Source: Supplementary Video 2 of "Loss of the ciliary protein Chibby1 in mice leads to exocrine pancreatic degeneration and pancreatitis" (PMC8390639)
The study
The authors examine the pancreas of mice lacking Cby1, a small protein found at the base of cilia, using tissue staining, electron microscopy and live imaging of isolated acini (clusters of enzyme-secreting acinar cells).

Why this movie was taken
It is part of a live test of zymogen granule (digestive enzyme granule) secretion. Acini isolated from adult pancreas were attached to a glass-bottom dish at 37 °C in the membrane dye FM1-43, whose fluorescence can report membrane newly exposed by exocytosis. Cerulean, a cholecystokinin analog that stimulates secretion, was added at 1 nM (time 0). This movie is labelled Cby KO; the companion is presumably wild type. Single panel: dye fluorescence is in pseudocolor over a grey image of the cells, probably transmitted light. The white arrow points to the acinar lumen. One image per minute; no clock is printed, and the paper gives both about 30 and 60 min as the duration. Scale bar 10 µm.

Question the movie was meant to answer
After stimulation, does FM1-43 fluorescence change in these acini, and if so where and when?

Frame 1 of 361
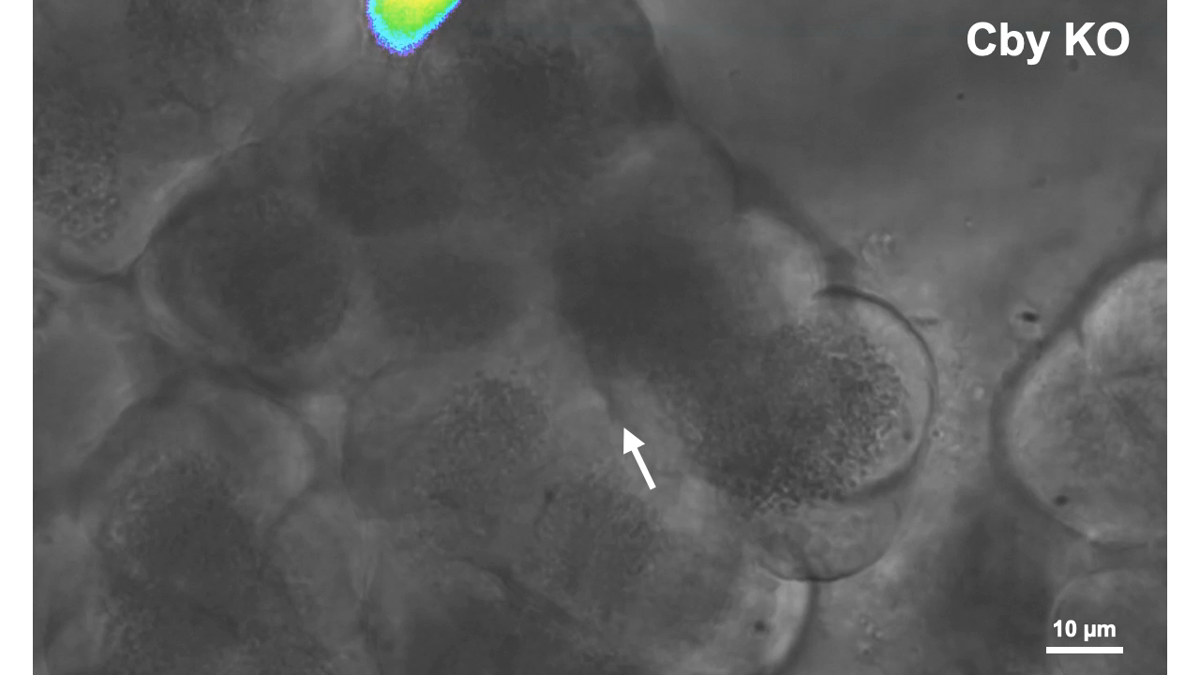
These pancreatic acini are clusters of polarized secretory cells that, at the start of the record, are still loaded with digestive enzyme granules. In the cell bulging from the edge of the acinus, densely packed grains, most likely zymogen granules, fill the interior and leave a smooth, granule-free rim beneath the outer, basal surface. Similar granular zones lie in neighbouring cells, some facing the narrow lumen marked by the arrow. So the Cby1-deficient cells shown here still make and store granules.

In normal acini, cholecystokinin-type agonists act on receptors at the basolateral surface and trigger calcium signals that start apically, where granules fuse with the membrane and empty enzymes into the lumen. Cerulean is meant to drive this pathway. FM1-43 fluoresces when it inserts into membrane, so fusion should brighten the lumen's border, provided dye reaches it past the tight junctions. The test is whether cells lacking Cby1 can still do this.

For now, no FM1-43 signal above the display threshold appears at the lumen or around the granules, so this is the baseline. The one intense patch, at the field's upper edge, is probably a damaged cell or debris that took up dye, since it is already bright at the outset.

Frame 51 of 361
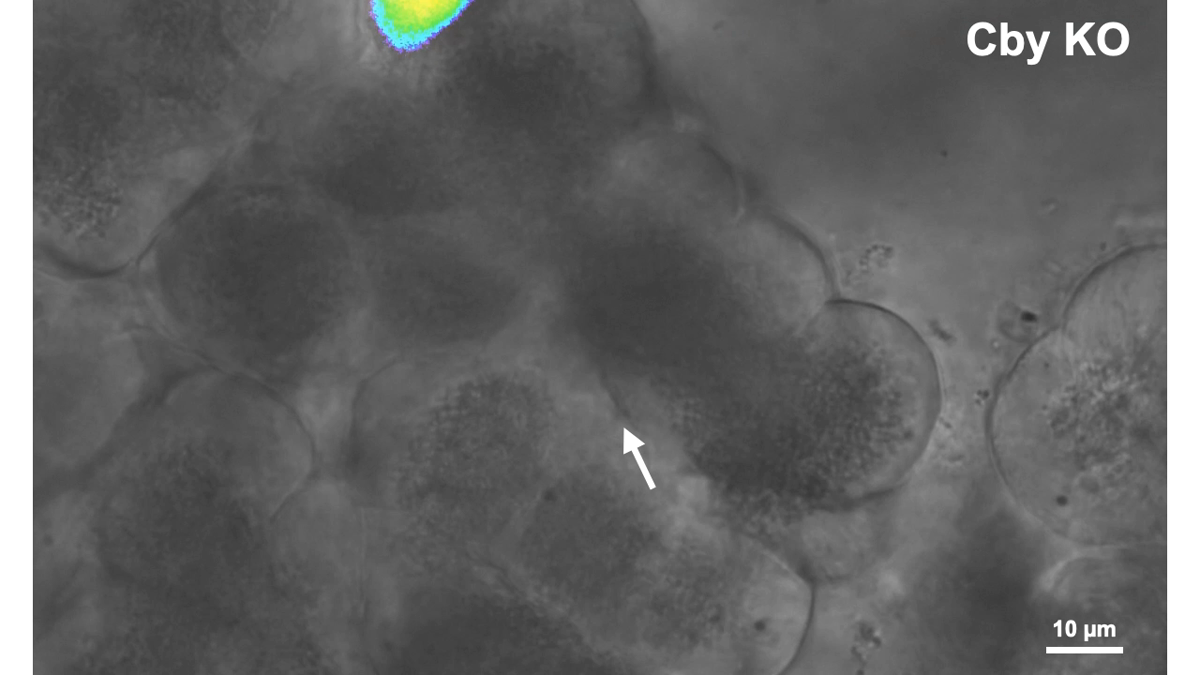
About 5 minutes into the record (one image per minute), the Cby1-deficient acini show no detectable secretory response. No FM1-43 signal crosses the display threshold at the arrowed lumen or along the apical borders, and the bulging cell keeps its packed granules and granule-free basal rim. In other mouse acini given CCK, granules start fusing at the apical membrane within seconds of the calcium spike (PMC3355174). In the wild-type companion, dye lights the arrowed lumen about a minute after the first image. A strong early burst of exocytosis should therefore have shown by now.

This silence fits delayed or weak exocytosis, but fusion below the threshold, or dye kept out of this particular lumen, would look the same. The companion shows that the assay can register a response, but one field of each genotype can't by itself pin the silence on loss of Cby1.

The neighbouring acinus gradually reveals a central cluster of granules, but its outline sharpens at the same time, so this is a focal shift rather than granule movement. The bright patch at the upper edge persists without spreading into adjoining cells, consistent with pre-existing damage or debris.

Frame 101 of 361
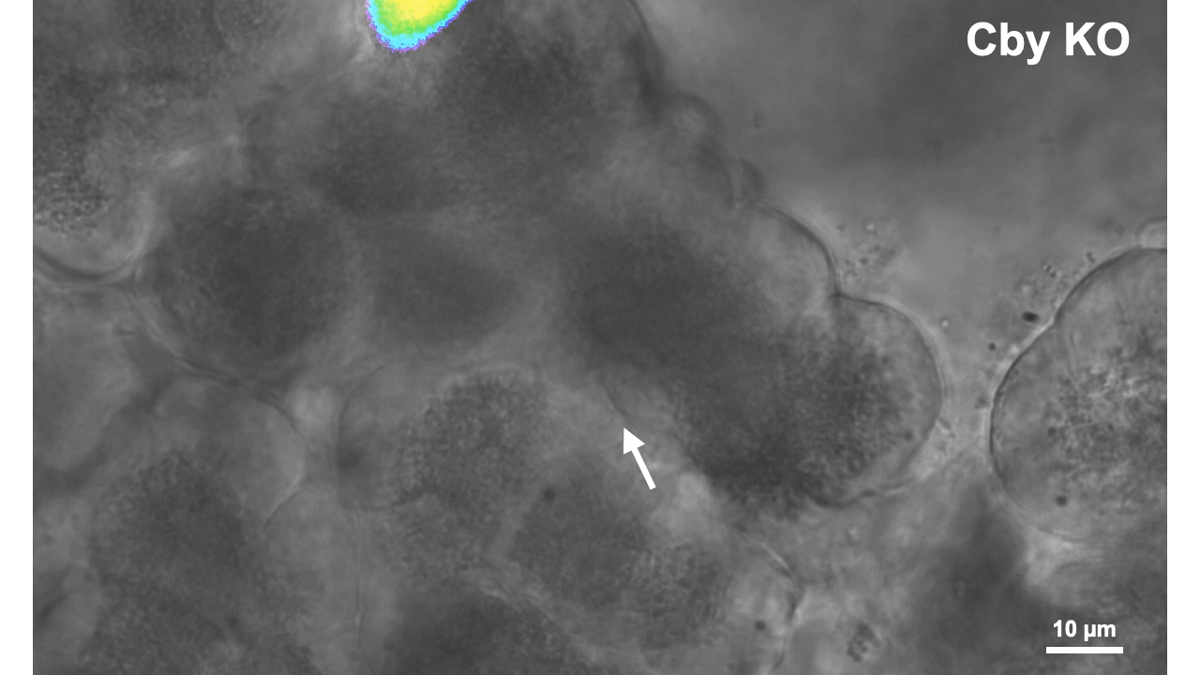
The Cby1-deficient acini still give no detectable secretory signal about 10 minutes into the record. FM1-43 stays below the display threshold at the arrowed lumen and along the apical borders, while in the wild-type companion the lit lumen roughly triples in area over these minutes. A response that was merely a few minutes late is becoming less likely, though weak fusion or a lumen sealed against dye is not excluded. The retained granules cannot decide it, because the responding wild-type cells also stay full of them.

The basal surfaces begin to change instead. In the separate acinus, a small, clear bump rises from the outer surface at about 7 to 8 minutes and persists. The membrane beneath it stays sharp, so it is probably a bleb rather than a focal effect. Two faint, granule-free domes also start to show on the large acinus's outer margin. In mouse acini, supraphysiologic caerulein moves F-actin from the apical to the basolateral side, which has been linked to blebbing and reduced secretion (PMC3688910), and 1 nM is probably in that range. But the wild-type acinus carries a bleb from its first image, so isolation alone may be enough. The pale cell beneath the bulging one loses its outline, perhaps as it leaves focus.

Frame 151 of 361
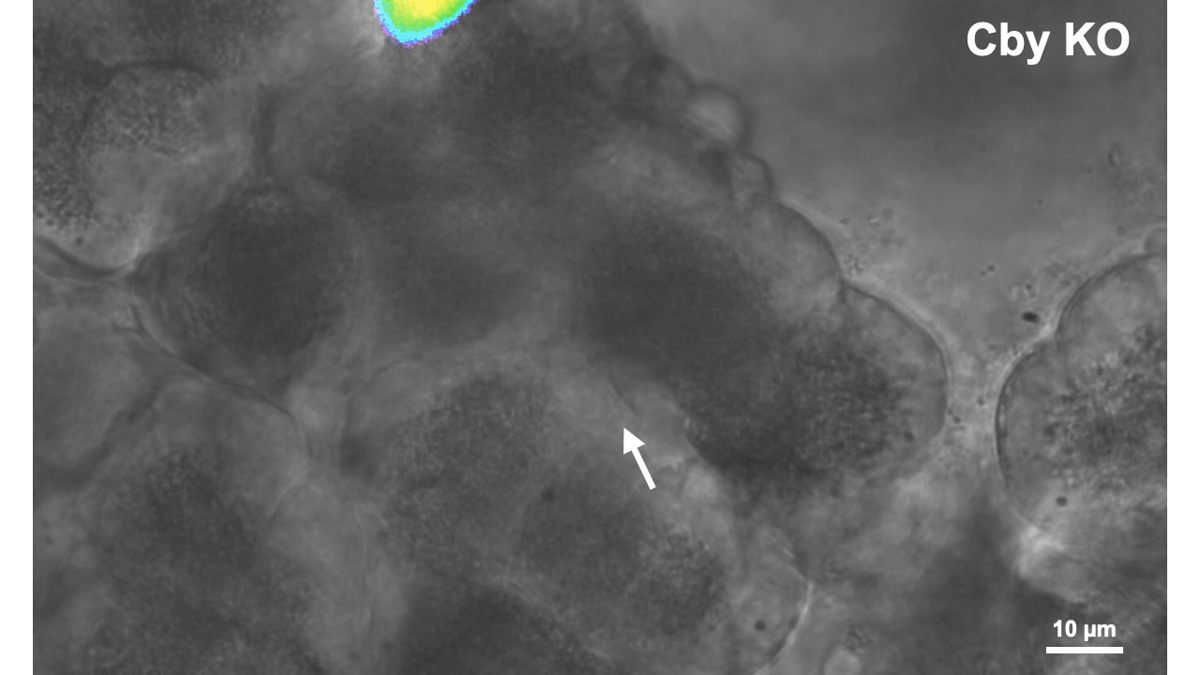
The Cby1-deficient acini still show no detectable secretory response about 15 minutes into the record. FM1-43 remains below threshold at the arrowed lumen and along the apical borders, and the bulging cell keeps its dense granules and clear basal rim. A sustained phase of exocytosis strong enough to register is therefore missing too, not just the early burst, although a sealed lumen or weak fusion could still hide secretion.

The clearest change is on the outer, basal margin of the large acinus, where the rounded, granule-free domes become distinct over the whole interval. The upper one widens from roughly 7 to 9 µm and projects farther into the bath, and a third begins to show beside it. Such growth is more than sharpening focus would give, so they are probably blebs, formed where cortical actomyosin contracts or the membrane loosens from it. Strong CCK-receptor stimulation or stress in isolated cells would both fit. They carry no FM1-43 signal, so they give no evidence of granule fusion redirected to the basal side.

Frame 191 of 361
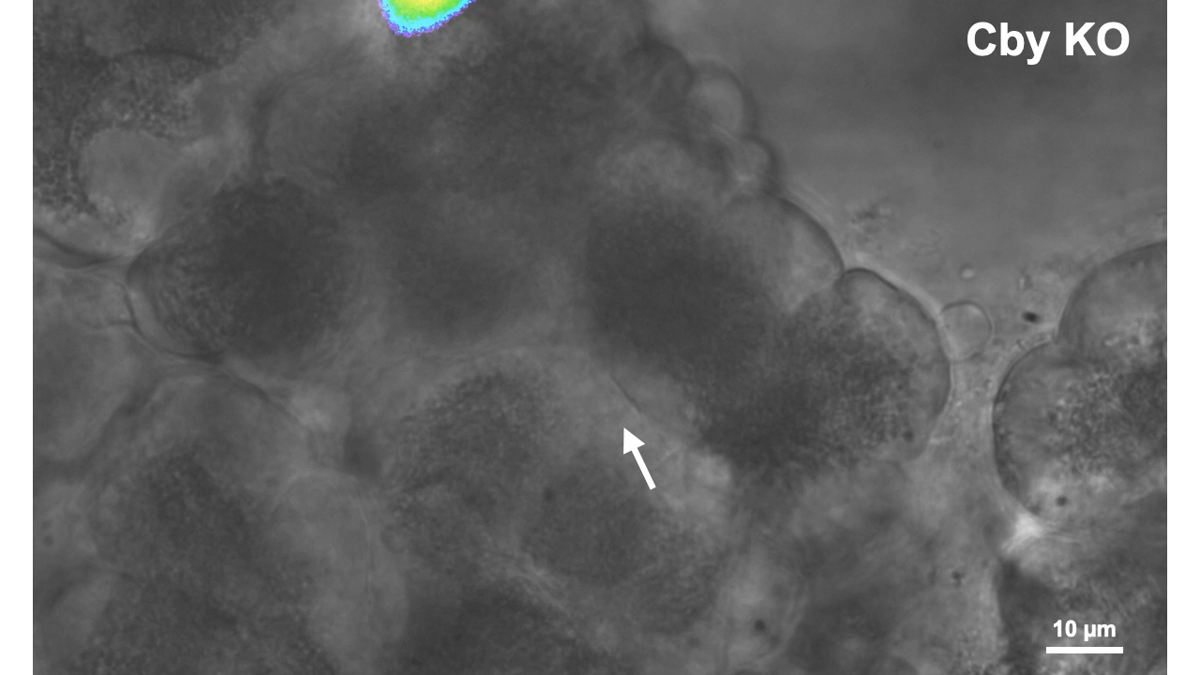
The bulging Cby1-deficient acinar cell now forms a bleb on its basal surface, while apical secretion stays undetectable about 19 minutes into the record. The bleb first shows clearly at about 17 minutes as a small, clear bud 4 to 5 µm across and swells to a rounded dome of roughly 7 µm within two minutes, without retracting. The cell's own edge stays sharp throughout, so focal drift is an unlikely explanation. Probably the membrane has come loose from its actin cortex and cytosolic pressure inflates it, leaving granules behind. Strong CCK-receptor stimulation or stress from isolation could cause this; loss of Cby1 need not. The separate acinus's own bump is gone from view by about 17 minutes, but whether it retracted, detached or moved out of the field is unclear.

The new bleb's membrane faces the bath yet shows no FM1-43 signal. Blebs in the wild-type companion are also unlit while its lumen is bright, so the display threshold probably hides ordinary dye-exposed membrane. The unlit lumen here therefore argues against strong dye accumulation but cannot exclude modest exocytosis. The granule-rich zones remain filled.

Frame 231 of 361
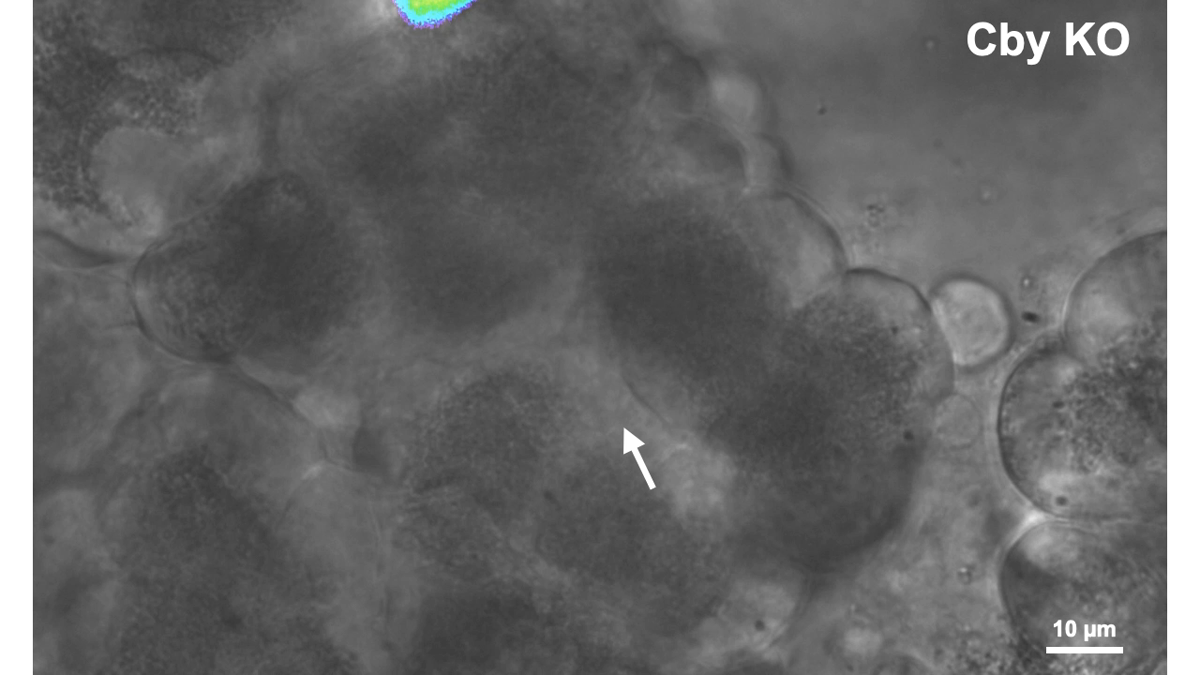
The bulging Cby1-deficient cell keeps blebbing basally without any detectable apical secretion, about 23 minutes into the record. Its first bleb enlarges steadily from roughly 7 to 10 µm, about a threefold rise in volume if spherical, and a second, fainter one buds from the same surface at about 20 minutes and reaches about 6 µm. In many other cells, a bleb stops expanding within about 30 seconds and retracts over 1 to 2 minutes as a new cortex forms beneath its membrane (PMC4632591). The first has now grown for about six minutes without retracting, so cortical repair is probably failing, or swelling is outpacing it. Both stay clear inside, so granules appear to be excluded.

A dark mass also comes into view beside the cell and gains a rounded edge. A neighbouring cell may be bulging outward, but the acinus settling through focus is as likely.

FM1-43 stays below threshold at the lumen and on both blebs, so this membrane remodelling gives no evidence of granule fusion. The only lit object, the patch at the field edge, is shrinking.

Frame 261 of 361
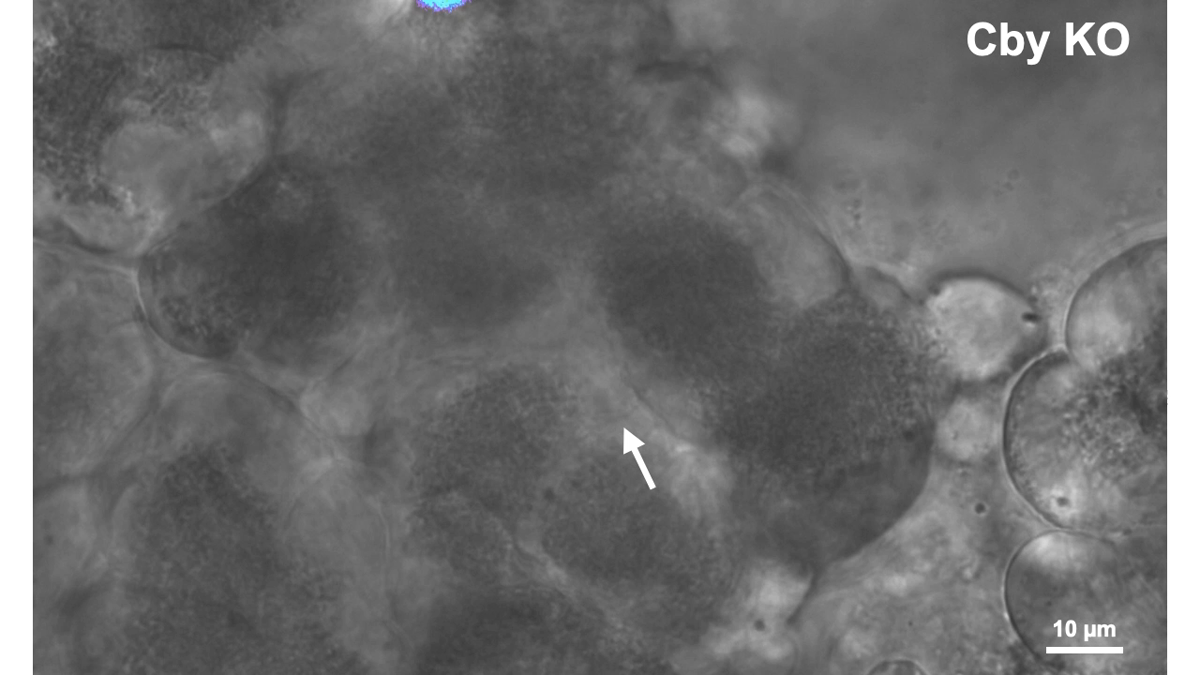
The basal blebs of this Cby1-deficient cell keep inflating without retracting, and apical secretion remains undetectable about 26 minutes into the record. The first bleb widens from roughly 10 to 13 µm and the second from about 6 to 8 µm, each more than doubling in volume if roughly spherical, so a working actin cortex has probably not re-formed beneath either membrane.

The cell's clear basal rim shrinks as its granules come to lie against the base of the first bleb, and the edge that separated them fades. Rim cytosol may be draining into the bleb, with granules moving into the vacated space. Blurring along the same acinus's outer margin means a focal shift could also contribute. The bleb stays largely clear, so granules are still mostly held back.

The lumen and blebs remain below the FM1-43 threshold, whereas the wild-type lumen is now near its largest lit area. Basal granule crowding therefore brings no detectable fusion, and these increasingly distorted cells may be stressed, making their secretory silence harder to attribute to loss of Cby1.

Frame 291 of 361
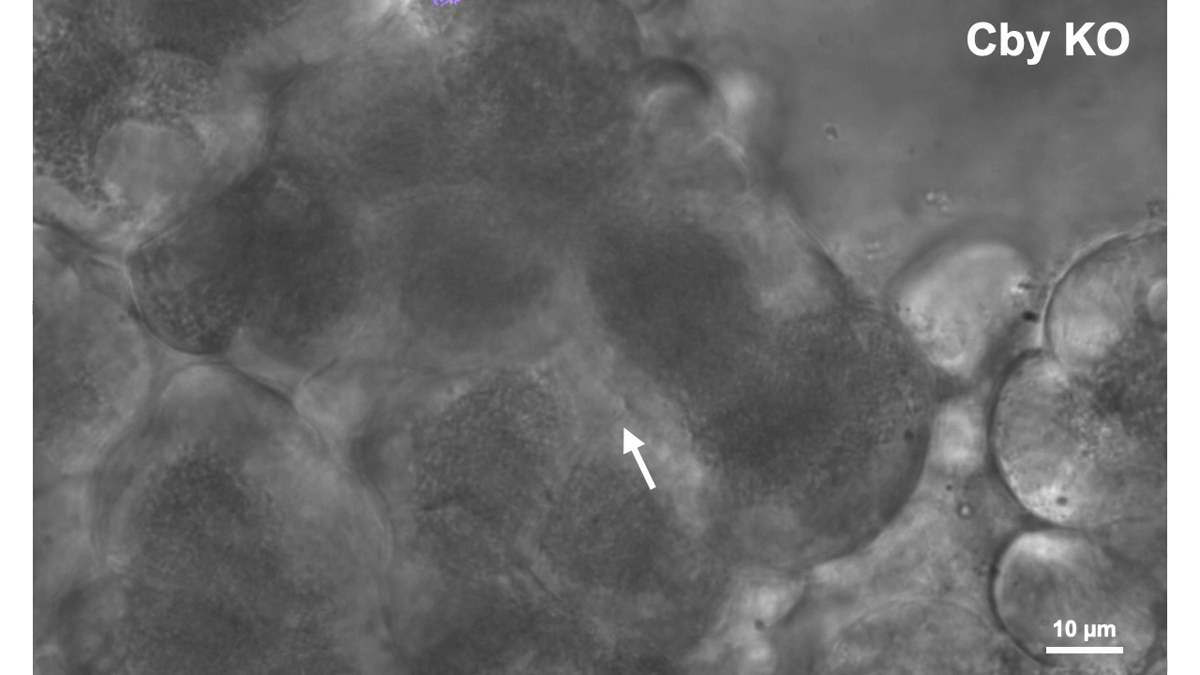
The first basal bleb of this Cby1-deficient cell keeps expanding, still without detectable apical secretion, about 29 minutes into the record. It stretches from a dome about 13 µm across into an oval roughly 17 µm long. Its softer outline suggests that it is partly leaving the focal plane, so the gain in volume is uncertain. The second bleb stops widening and becomes narrow as the neighbouring acinus moves closer, probably because it is squeezed between the two. A weakly supported membrane would deform this easily.

Along the upper margin of the same acinus, a dome that had blurred returns to focus and another comes into view beside it, so blebbing probably involves more than one cell. The edge between granules and the first bleb is partly visible again, so its earlier fading, which I linked to draining rim cytosol, was probably at least partly focal.

The lumen stays below the FM1-43 threshold. The stray patch at the field edge has nearly vanished. It receded by about 7 µm while the nearby tissue shifted only 1 to 3 µm, so it is probably also leaving focus or moving on its own, and its loss isn't a secretory event.

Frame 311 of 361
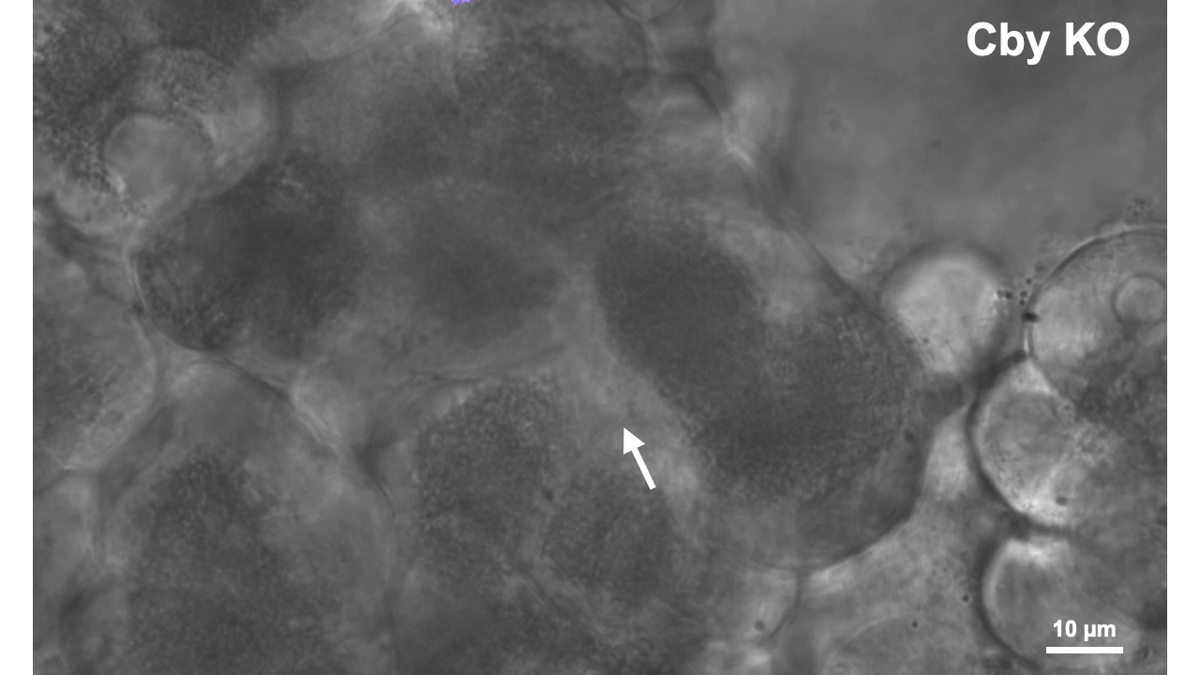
The basal blebs of this Cby1-deficient cell stop gaining visible size, and apical secretion remains undetectable about 31 minutes into the record. The first bleb rounds up from an oval roughly 17 to 18 µm long to a dome about 15 µm across. The neighbouring acinus advances about 3 µm, and the second bleb becomes hard to tell from the clear gap between the two, so crowding is probably reshaping both. Fluid could be returning to the cell, but a focal shift could also make the section smaller, so this is not clear evidence of cortical repair or retraction.

As the neighbour moves, a clear, round body about 7 µm wide comes into view inside its outer cell. A vacuole, which strong CCK-receptor stimulation can induce, is possible. But a similar body of 6 to 7 µm lies in a wild-type acinar cell, so a nucleus is more likely and nothing here points to a knockout-specific change.

Granule-rich zones persist and the lumen stays below the FM1-43 threshold. The edge patch remains almost absent, so no displayed signal has replaced it.

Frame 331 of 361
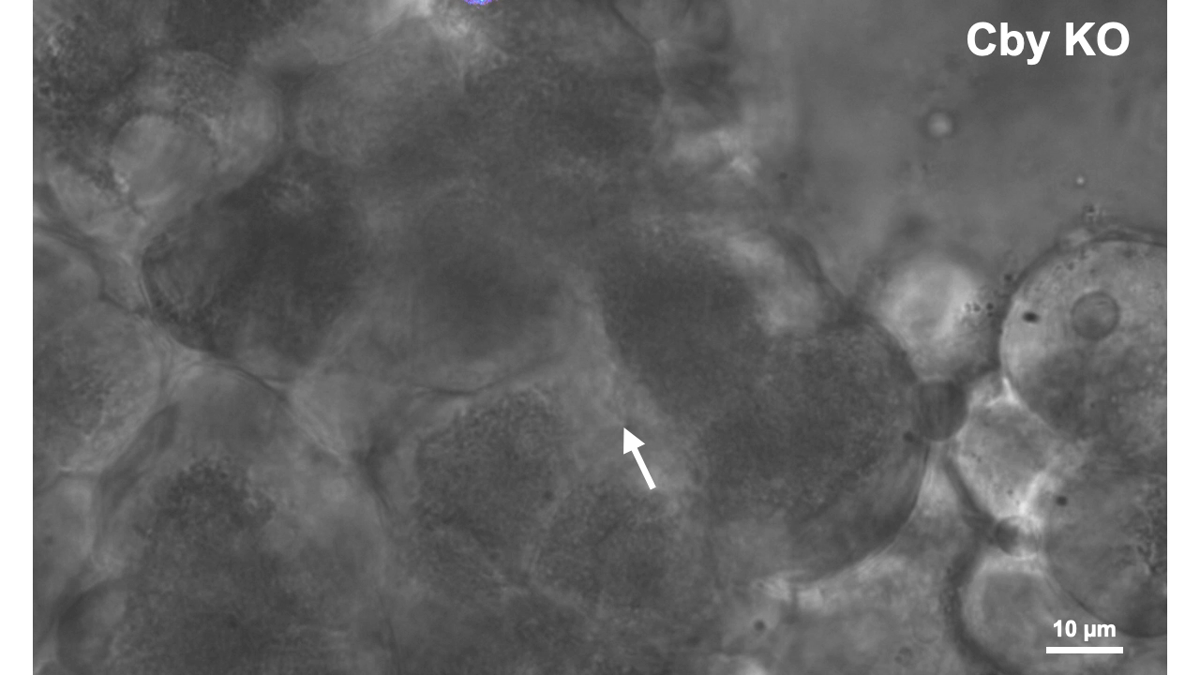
The Cby1-deficient acini show crowding and continued membrane distortion, but still no detectable apical secretion, about 33 minutes into the record. The neighbouring acinus pushes 3 to 6 µm closer, and the round body in its outer cell moves with it. That body changes from clear to dark at nearly constant size, so focus has shifted; a nucleus remains the likelier reading.

The first basal bleb now looks softer and only about 13 µm across. It may be losing fluid or settling, but with this focal change its smaller section is not evidence of retraction. A dark, round body, projecting about 6 µm and 7 to 8 µm long, sharpens at the cell's basal surface between the two blebs, and another appears between the neighbour's outer cells. Both may be further buds or shed vesicles, though faint traces of the first were already there.

Granule-rich zones persist and the lumen stays below the FM1-43 threshold, so no late secretory phase has emerged. The edge patch merely returns slightly as the tissue shifts.

